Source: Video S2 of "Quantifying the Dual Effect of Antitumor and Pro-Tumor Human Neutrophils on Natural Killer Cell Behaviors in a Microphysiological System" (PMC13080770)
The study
The authors build a microfluidic chip in which human NK cells (NK-92MI line), neutrophil-like cells (differentiated HL-60, unpolarized or polarized to N1-like or N2-like states) and pancreatic tumor spheroids (RFP-PANC-1 line) are cultured in 3D collagen gel, and measure NK cell migration, motility, tumor cytotoxicity and tumor infiltration.

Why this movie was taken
It belongs to the cytotoxicity assay, in which spheroids and NK cells share one collagen-filled side channel. Red is the RFP tumor spheroid, blue is NK-92MI cells (prestained with DiD dye), and green is CellEvent Caspase-3/7, a reporter of apoptosis; red and green overlap appears yellow. Single panel, live epifluorescence, 10X objective, one frame every 2 h for 24 h; the printed clock is hours:minutes. Neutrophils are unstained in these experiments, and it is not stated whether any are present here. The length of the scale bar is not stated for the movie.

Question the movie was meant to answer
Does the caspase-3/7 signal of a tumor spheroid change over 24 h in the presence of NK-92MI cells, and if so, when and where?

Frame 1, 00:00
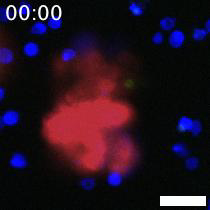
A small cluster of RFP-expressing PANC-1 pancreatic tumor cells shares a collagen gel with NK-92MI killer cells, and at time zero the tumor is essentially free of caspase-3/7 activity. From other work, NK-92MI cells make their own IL-2 and carry very few inhibitory receptors [PMC12191011]. To kill, they must crawl through the matrix, form a synapse with a target and release perforin and granzymes, or engage death receptors; both routes can activate caspase-3 in the target. That protease cuts the DEVD peptide of CellEvent, freeing a dye that binds DNA and lights up the dying cell's nucleus. The experiment asks whether and where this happens over 24 h.

The tumor cells form an irregular, lobed aggregate whose RFP is strong and continuous, consistent with largely intact cells, though such a bright signal could hide weak reporter. Most NK cells are round and dispersed in the surrounding gel. Round shape need not mean inactive: in other cultures most NK-92MI cells kill without elongating [PMC5216932]. A few already lie against or over the tumor margin, but overlap in this widefield view does not prove contact. The only clear reporter signals are a faint spot beside the upper lobes and two more on NK cells in the gel, one above the tumor and one to its side, probably isolated background death.

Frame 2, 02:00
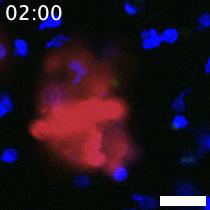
Some NK cells have begun to search the matrix, but the tumor is not yet dying. About half of the free NK cells are now elongated or bent, against about a third at the start, and one in the gel trails a thin process. This is the shape change expected when actin-driven protrusion and myosin contraction squeeze a lymphocyte through collagen pores. A bent NK cell now overlies the dim upper lobes, and a blurred one sits where they meet the main mass, so NK cells are probably probing the tumor surface, though being above or below it would look the same.

The main mass has changed outline, with a lobe pushing out at one side and weaker RFP below it. With no reporter rise there, cell rearrangement or a focus change explains this better than killing. The spot by the upper lobes persists without spreading. A faint new reporter streak lies in the gel where a round NK cell had been, possibly that cell dying. Two hours may simply be too short for contact, killing and detectable caspase activity.

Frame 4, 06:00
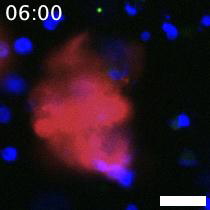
NK cells now appear to be engaging the tumor, but they have not yet triggered detectable apoptosis in it. The round NK cell at the tumor's lower tip overlapped the margin by 04:00. By 06:00 DiD forms an elongated band along that edge, either one cell spreading or several gathering. Lasting association fits adhesion through integrins such as LFA-1, which precedes granule release, though this view cannot show a synapse. Another NK cell has appeared beside the upper lobes, where the faint reporter spot is now barely visible.

The tumor's RFP has filled in between the main mass and upper lobes, and a pointed projection has formed at the top. Without a reporter rise, this suggests live-cell rearrangement or a focus change. The one clear caspase-3/7 gain is a compact spot in the gel beyond the tumor, faint at 04:00 and bright now. It carries no DiD or RFP, so it may be a cell fragment or, if any are present, an unstained neutrophil. Only about a third of free NK cells are elongated again, so the extra searching shapes of 02:00-04:00 were transient, and crawling is probably intermittent.

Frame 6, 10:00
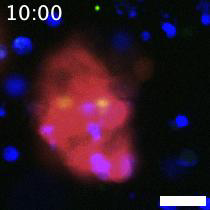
The tumor has begun to show apoptosis: two separate caspase-3/7 spots appear within the main mass at 10:00, with none visible there at 08:00. Each is roughly the size of a nucleus or cell, as expected if single cells switch on effector caspases rather than the whole spheroid failing together.

NK cells have also accumulated. The group at the lower tip moved inside the RFP outline by 08:00, and by 10:00 distinct DiD signals overlie the center and both flanks, consistent with infiltration or crawling over the surface. One lies next to the brighter reporter spot, where blurred DiD had already been present at 08:00, so a granzyme or death-receptor hit there is plausible; elsewhere NK-92MI cells often hold a target for over an hour [PMC5216932]. The other spot has no NK cell beside it, and the NK-rich tip remains reporter-negative. The killer may have moved on, or contact there has not yet led to death; spontaneous tumor death or a dying NK cell cannot be excluded. NK cells can indeed show the signal: one in the gel beside the upper tumor, and another farther out, have begun to gain weak reporter since 06:00. Outside the two spots the tumor is reporter-negative and strong in RFP, so most tumor cells are probably still intact, although saturated RFP could hide a partial loss.

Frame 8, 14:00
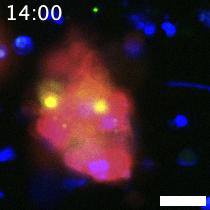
Apoptosis in the tumor is intensifying and reaching beyond the first two sites. Both caspase-3/7 signals became much brighter by 12:00 and stayed strong at 14:00, as expected when reporter dye accumulates on DNA. The flank signal shrank to a compact spot by 12:00, which fits nuclear condensation or coming into focus, while the central one widened. The flank signal also lies closer to the tumor margin than at 10:00, either because the dying cell was displaced or because a neighbor switched on.

A diffuse reporter haze appeared above the central spot by 12:00. By 14:00 a separate diffuse patch has appeared in the lower center, where there was no reporter at 12:00, and another above the flank spot. These are probably further dying cells out of focus; glare from the bright spots may contribute but does not readily explain a patch separated from them by dimmer tumor.

A blurred NK cell lay beside the flank spot at 12:00 but is not evident there at 14:00, consistent with hit-and-leave killing but not proof of it. DiD persists at the lower tip without a bright reporter spot, so NK presence alone does not predict death. RFP persists broadly, arguing against wholesale tumor lysis.

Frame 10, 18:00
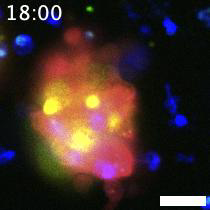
Tumor apoptosis is spreading from the first two sites to several. Caspase-3/7 rises in the lower center of the main mass, diffuse at 16:00 and by 18:00 as bright as the older spots and broader, probably from more than one dying cell. Haze was already there at 14:00, so it was at least partly real early or out-of-focus death rather than glare. DiD flanked this site at 16:00, and a fourth spot at 18:00 lies where DiD overlapped the tumor earlier. This strengthens the case for local NK killing, though a dying NK cell could contribute. The first two signals persist, as expected for DNA-bound dye in uncleared corpses.

A blurred reporter patch with little RFP now borders the lower flank; it could be a tumor cell that has leaked RFP or an out-of-focus dying NK cell. A rounded RFP body at the apex and projections below the tip suggest loosening cohesion, or live-cell movement. The NK-occupied tip still lacks a bright reporter spot, and much RFP remains, so killing is patchy.

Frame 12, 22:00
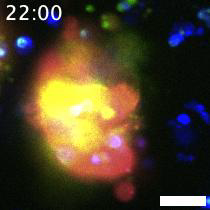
Apoptosis has gone from scattered cells to a joined region of the tumor. The steepest spread came between 18:00 and 20:00, when the reporter-bright area nearly doubled: the flank signal grew into several lobes and the lower-center one broadened. From 20:00 to 22:00 the area grew by only about a sixth, but the brightest core expanded across the gaps, so caspase-3/7 is now nearly continuous across the flank and center, with weaker signal rising toward the upper lobes. Many neighboring cells have probably activated caspases, though saturation and glare prevent counting. DiD now overlaps strong reporter in the center, so an NK cell may be killing there, dying there, or lying above a corpse. The long lag has no visible cause. Sublethal hits from cytotoxic T cells can add up until a target dies [PMC8410835], but granule killing by primary NK cells can be switch-like after one sustained contact [PMC5216932], so slow NK arrival fits as well.

The lower lobe keeps strong RFP and little reporter. Two NK cells overlie it, and a small, weaker reporter-positive body adjoins each, possibly a hit target, a fragment or the NK cell itself. The projection below the tip rounded up by 20:00 and at 22:00 is set off from the lobe by a dim gap, suggesting loosened cohesion. An NK cell beside the upper tumor flared with reporter at 20:00, evidence that some NK cells die too; other new spots in the gel above the tumor lack DiD and could be fragments or unstained neutrophils, if present.

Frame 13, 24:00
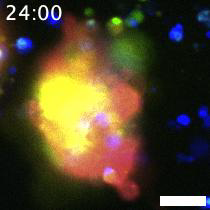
Tumor apoptosis is still advancing slowly, mainly toward the upper lobes, while the joined region consolidates. The reporter-bright area across the flank and center grows by only about a tenth since 22:00, with most of the new area along its upper and outer edges. On its inner side a small reporter lobe has faded or moved out of focus, and an NK cell now lies close to its place. Spread therefore continues at about the pace of the previous two hours, far below that of 18:00-20:00, although saturation could hide further increases inside.

The side and lower lobes keep strong RFP with little reporter despite overlying NK cells. These tumor cells may be resisting, not yet sufficiently hit, or lying at a different depth. One NK cell near the tip adjoins a small reporter-positive body, possibly a dying target or fragment. The rounded tip body is now joined to the tumor by a broad neck, so it either kept a thin link or reattached, as a live cell could.

Beside the upper lobes, a blurred caspase signal with little RFP has brightened, probably out-of-focus death of uncertain cell type. Overall, apoptosis appeared by 10:00, intensified late and remained regional; without an NK-free control, this movie cannot prove NK cells caused it.

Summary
NK-92MI cells kill by crawling through collagen to a target, forming a synapse and delivering granzymes or death-receptor signals, either of which can activate caspase-3/7 and light the reporter on the dying cell's DNA. At 00:00 the PANC-1 tumor was essentially reporter-free, with mostly round NK cells around it. Some NK cells elongated at 02:00-04:00, though many later rounded again. By 06:00 DiD lay along the tumor's lower tip, and by 10:00 it overlay the center and flanks, consistent with infiltration or surface crawling.

Two nucleus- or cell-sized caspase signals appeared in the main mass at 10:00 and brightened by 12:00-14:00, when a separate diffuse patch arose in the lower center. By 18:00 four bright sites were present. The bright area nearly doubled between 18:00 and 20:00, then grew more slowly, joining across the flank and center by 22:00 and creeping toward the upper lobes by 24:00. The side and lower lobes kept strong RFP and little reporter, so apoptosis was extensive but regional. The long lag and late rise could reflect slow NK arrival or accumulating hits, but that is a guess.

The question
Yes, the tumor's caspase-3/7 signal rises strongly. It is essentially absent through 08:00, appears as two spots in the center and flank at 10:00, intensifies by 14:00 as a diffuse lower-center patch appears, is bright in the lower center by 18:00, spreads fastest at 18:00-20:00 and becomes nearly continuous across flank and center by 22:00-24:00. The upper tumor gains weaker signal from about 18:00, becoming stronger at its base by 24:00, while the side and lower lobes remain mostly negative.

The movie answers when and where clearly for this one spheroid, to within 2 h and in projection. It only partly addresses the role of NK cells: DiD adjoined some sites, but there is no NK-free control, depth is unresolved, and dying NK cells may contribute. Saturation limits late quantification.

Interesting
1. The NK-associated lower tip and lobe stayed largely reporter-negative from 06:00 to 24:00, with only small, weak positive bodies beside NK cells there at 22:00 and 24:00. These tumor cells may resist killing, or the NK cells may be exhausted or at another depth. The mismatch is clear, its cause uncertain. Confocal imaging with calcium and degranulation reporters could separate these.

2. Caspase signal appeared in the surrounding gel, some of it with DiD: an NK cell near the tumor's upper side gained weak reporter from 08:00-10:00 and flared at 20:00, and more positive bodies lay above the tumor by 20:00-24:00. Some NK cells are probably dying, from culture stress or after killing (moderate confidence). Bodies without DiD could be fragments or unstained neutrophils, if any are present. NK-only gels and nuclear labels for NK cells and neutrophils would test this.

3. Apoptosis grew outward from early sites into one joined region. Death might spread between neighbors, or NK cells might concentrate there; overlapping glare also contributes (low confidence). Faster 3D imaging with nuclear-labeled tumor cells, with and without NK cells or perforin and death-receptor blockade, could distinguish these.

